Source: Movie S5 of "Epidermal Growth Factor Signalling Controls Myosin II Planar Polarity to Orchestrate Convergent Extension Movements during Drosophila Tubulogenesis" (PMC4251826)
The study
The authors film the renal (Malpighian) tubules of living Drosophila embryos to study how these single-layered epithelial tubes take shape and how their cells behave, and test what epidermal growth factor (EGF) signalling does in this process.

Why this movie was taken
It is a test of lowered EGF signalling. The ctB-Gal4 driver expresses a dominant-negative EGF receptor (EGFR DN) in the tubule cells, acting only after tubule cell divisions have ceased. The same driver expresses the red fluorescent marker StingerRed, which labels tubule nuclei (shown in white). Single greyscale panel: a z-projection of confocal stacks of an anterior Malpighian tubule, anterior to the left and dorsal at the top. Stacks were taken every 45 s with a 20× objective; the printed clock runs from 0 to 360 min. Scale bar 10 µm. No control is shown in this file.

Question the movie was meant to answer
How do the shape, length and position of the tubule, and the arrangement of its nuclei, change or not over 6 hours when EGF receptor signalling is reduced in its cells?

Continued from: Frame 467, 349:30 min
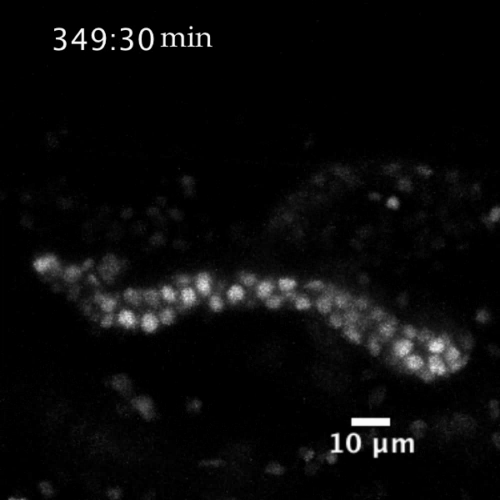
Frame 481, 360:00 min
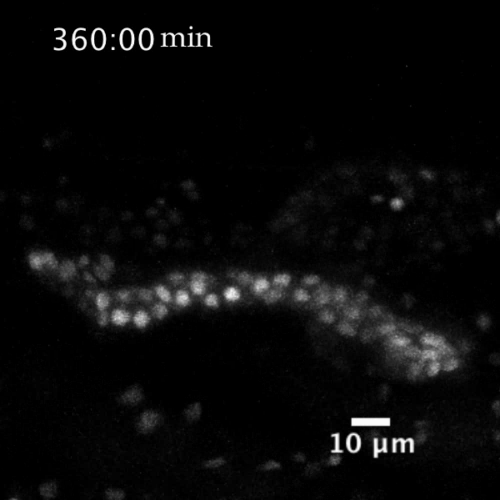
The renal tubule now shifts forward rather than lengthening, still under EGFR DN. StingerRed nuclei move about 1-2 µm forward along most of the proximal arm, much of it after 356 min; the leading edge gains about 1 µm and the gut end moves about 2 µm the same way. Two nuclei ventral to the tubule go back and forth and end 2-3 µm further posterior, which weakens tissue drift as the carrier here.

The gut-end nuclei, ringed around a darker centre until 359:15, look elongated and hazy only in the last stack. Gut contraction or rotation could do this, but motion during that stack would smear them too, so it cannot be called a lasting change. At the leading edge, the elongated profile resolves into two nuclei, supporting overlap. The tip cell keeps its 5-6 µm gap.

Over six hours, the visible axis grows from about 40 to roughly 145 µm, partly by turning into view, but most of that was reached by 146 min and the distal arm has shrunk to about 20 µm. The study's control tubule passes 350 µm by 267 min, with a distal arm near 170 µm narrowing to a single row of nuclei. Lowered EGF reception thus permits bending and early forward movement but apparently blocks most later elongation. The rear stays about three abreast, consistent with reduced intercalation, although nuclei alone cannot prove it.

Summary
The renal tubule bends and moves forward with EGFR DN expressed, but most of its later elongation fails. In other work, tubules lengthen after divisions end (PMC3898071), by cells intercalating around the lumen. Here, the short, broad tubule at 0 min folds into a hook by 22-30 min, and its bend leads an advance of about 77 µm by 118 min, close to the roughly 84 µm in the study's control movie. The advance then slows sharply, while the control's continues. By 146 min the tubule is a hairpin, with a slender distal arm followed by the tip cell and a thicker proximal arm.

From then on, StingerRed nuclei alternately slide around the bend and spread along the proximal arm. The leading edge retreats about 7 µm at 157-202 min, recovers by about 260 min, makes no lasting gain until about 330 min, and ends only 2-3 µm ahead of its 146-min position. Gut pull, surrounding tissue and local extension may all contribute; none explains every interval.

Mid-arm narrows only from roughly 12 µm at 146 min to 9 µm at 360 min. Slow intercalation is therefore possible, as are stretch and rolling.

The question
The movie answers this well when set beside the control. The tubule changes from a 40 µm mass to about 125 µm at 146 min, then gains only some 20 µm to 360 min, part of it turning into view. The control grows from about 240 µm at 146 min to over 350 µm at 267 min. The leading edge moves over 80 µm forward, nearly all before 146 min; the control's goes nearly 200 µm by 292 min. The distal arm shortens to about 20 µm, where the control's reaches about 170 µm.

StingerRed nuclei go from several abreast to one or two distally and two to three in mid-arm, but stay about three abreast near the gut (360 min). The control thins to a single row near its tip and about two along much of its length. Shortfall in length and advance is therefore clear, and weak intercalation is the likeliest cause. Without cell borders I could not confirm neighbour exchange, each condition is one embryo, the control was already hooked at 0 min, and nothing reports how strongly EGFR DN blocked signalling.

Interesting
1. Lowered EGF reception seems to spare the early advance and stop the later one: the bend matches the control until about 118 min, then gains about 9 µm against more than 100 µm. Early movement may rest on bending and guidance of the bend, and later movement on intercalation. Confidence is moderate, from one embryo each. Switching EGFR DN on at different times, and combining it with loss of Dpp guidance, would test it.

2. The distal arm collapses although the tip cell survives. The isolated nucleus, marked as the tip cell in the study's reconstruction of this tubule, moves forward and its gap with the arm closes from about 11 to 4-6 µm (146:15-360 min). In tubules without tip cells the bend also shifts distally and the distal arm shrinks, because muscle anchorage is lost (PMC3898071). Anchorage may thus be weak here, or the distal cells may simply fail to intercalate. I am confident of the shortening, not of the cause. Imaging tip-cell contact with the alary muscles would test it.

3. Cells turn through the bend: distal nuclei move forward while proximal ones often retreat, and the study's reconstruction shows rings from the distal arm reaching the front of the bend and others passing into the proximal arm by 231 min. The bend is then a position, not a fixed set of leader cells, whereas bend cells are relatively stable in normal tubules (PMC3898071). Confidence is fairly high for the turning; its driving force is unknown. Photoconverting bend cells and cutting either arm would test it.

